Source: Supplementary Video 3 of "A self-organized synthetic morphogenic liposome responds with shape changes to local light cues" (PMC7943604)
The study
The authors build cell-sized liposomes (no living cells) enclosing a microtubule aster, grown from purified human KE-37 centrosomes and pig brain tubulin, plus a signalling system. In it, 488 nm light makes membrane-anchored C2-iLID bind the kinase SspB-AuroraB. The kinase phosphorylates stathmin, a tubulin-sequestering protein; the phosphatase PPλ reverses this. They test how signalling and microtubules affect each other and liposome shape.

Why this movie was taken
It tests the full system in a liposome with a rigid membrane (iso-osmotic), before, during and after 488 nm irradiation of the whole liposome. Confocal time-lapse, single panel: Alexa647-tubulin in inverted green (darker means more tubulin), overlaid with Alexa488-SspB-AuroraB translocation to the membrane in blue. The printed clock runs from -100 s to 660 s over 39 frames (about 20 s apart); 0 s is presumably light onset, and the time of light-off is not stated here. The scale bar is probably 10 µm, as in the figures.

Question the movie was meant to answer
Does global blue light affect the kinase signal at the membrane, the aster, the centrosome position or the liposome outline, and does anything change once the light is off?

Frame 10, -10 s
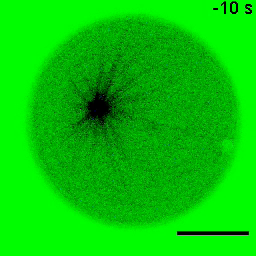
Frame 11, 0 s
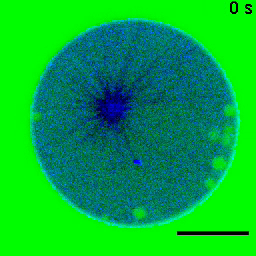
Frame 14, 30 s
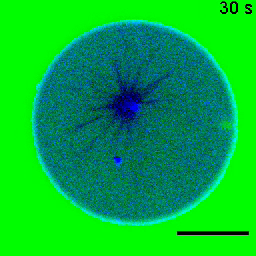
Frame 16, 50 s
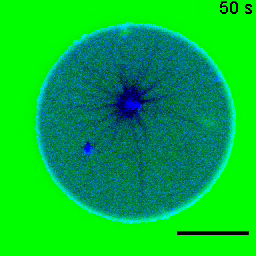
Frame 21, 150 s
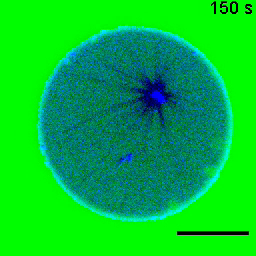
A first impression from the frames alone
Both defocus episodes are followed by a sharp core in a narrower section, so the focal plane seems to follow the aster. Seen: at -30 s the core becomes a loose star while the section is still about 30.5 µm wide. By -20 and -10 s the core is dense again and the section is about 30, then 29.6 µm wide. The same order recurs later: loose star at 420 s in a section about 30.4 µm wide, dense core at 450 s in one about 29.3 µm wide. Inference: the aster moves in depth and the plane is then moved onto it by refocusing or autofocus, or it returns to a plane that has shifted relative to the liposome. Section width would then be a usable depth gauge for the core. The notes treat width as section height but do not use these paired events. The first episode starts before light, so this depth motion does not need kinase activation.

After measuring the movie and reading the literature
Moving focus hides aster's depth inside the liposome
In this one liposome the microscope's focus apparently moved up and down with the microtubule star, so the liposome only seems to shrink and swell, and the star that looks re-centred after the light goes off is probably still well away from the true centre.

What cannot be tested comes first: there is no record of stage height, so who or what moved the focus, and on which side of the equator, is unknown. Everything about depth below is inference from one liposome.

An aster in a spherical liposome can move in depth as well as sideways, but one confocal plane shows only the sideways part. The first reader saw the core go soft twice and return sharp in a narrower section. Both events are real (2 of 2): the core is lost only at -30 s and 420 s, and the section then goes from 30.8 to 29.95 µm and from 31.2 to 28.95 µm. They are not special, however. Width cycles 31-26.5-31-27 µm through the movie with a sharp core in 37 of 39 frames, and 3 of 5 large drops follow no soft frame.

The liposome probably did not shrink. Its outline blurs as it narrows, as an oblique cut through a fixed 15.6 µm sphere should (R2 0.91 in light, 0.98 after, 0.84 pooled), and lumen signal ignores the predicted volume change. Against this, the blur correlation falls to about -0.5 to -0.6 on frame-to-frame differences, significant only in the light phase, and a weak one appears even where width is constant. In Video 5, left, the core vanishes twice and reappears in the very frame where the section shrinks by about 3 µm (2 of 2). In its partner without stathmin it reappears at constant width (0 of 1), and Video 6 shows no clear narrowing. Width is thus a coarse gauge, useful far from the equator only.

The consequence is larger than the observation. The paper measures the centrosome 'at the plane of the centrosome' and says it reverted to a central position after light; Fig. 5c shows the changing contours without comment. Restoring depth from width, the offset is about 0.30 R at -100 s, 0.43 R at light onset, 0.65 R at 220 s and 0.50 R at 660 s, when the in-plane offset is only 0.08 R. With 2 µm of focus slack the final value is 0.38-0.63 R; with a 15% flattened liposome as well, 0.30-0.56 R. So full re-centring is unlikely here, while the light-phase rise and partial retreat are only just resolved. The steady radius after 450 s also fits rotation of the whole liposome.

The finding itself is an acquisition effect implicit in the Methods. Nearest opened paper is the source (PMC7943604); the review PMC7348834 makes no such correction in the passages read. What remains new is the depth correction of this single time-lapse.

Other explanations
(1) Liposome really shrinks and swells (about 3%): needs volume x0.62 and back in minutes; contradicted by blur law, lumen signal and the 10 s jumps in Video 5. Caveat: the blur correlation is weak after differencing and per-frame display normalisation cannot be excluded. (2) Fixed focus with passive stage drift or bobbing (about 5%): explains D, not a core sharp in 37 of 39 frames over 8 µm of height. (3) The whole liposome with its aster rotates, plane following (about 25% as a contributor after 450 s): inferred 3D radius is steady at 0.48-0.51 R from 450 to 660 s while the in-plane offset falls, which rotation or sliding explain equally; it cannot explain the change 0.30 to 0.65 R. No lasting surface landmark was tracked to test it. (4) True aster disassembly and regrowth (about 1%): the dense core is back in the next frame. (5) At -30 s the plane slipped instead of the aster moving (about 35% for that frame): D is 0.2 µm wider and the edge slightly sharper there.

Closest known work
Nearest opened: PMC7943604 (source). Same data, same plane-of-centrosome practice and the contours; differs in reading the late in-plane position as central and never using section width for depth. Left as new: only the depth correction of this one time-lapse and its effect on the re-centring statement. PMC7348834 (opened, passages): review of centrosome centring including in vitro asters in microchambers and liposomes; same positioning physics, no depth correction in those passages. PMC12078856, PMC5838244, PMC10911390 (abstracts only, not opened): microtubules in hybrid vesicles, asters in embryos or explants. Searches for section width as a depth gauge or 2D versus 3D centrosome position found nothing close; the geometry is elementary.

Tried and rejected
Volume change: against edge blur and lumen signal, with the caveats given. Narrowing as a general rule after core loss: rejected, 4 of 5 recoveries in spherical liposomes and none clear in Video 6. Narrowing as specific to the soft frames: rejected, 3 of 5 large drops have no soft frame before them. Duplicate frames: none in the main movie; Video 5 left is frozen from frame 42 and those frames were ignored. Graded core sharpness: saturated, shows only total loss. Sign of depth: not recoverable. RCD reproduction: timing agrees with Fig. 5d, height does not (about 0.37 against 0.53), so the published scaling was not reproduced. Assumed radius 15.6-17 µm: final 3D offset stays 0.50-0.61 R.

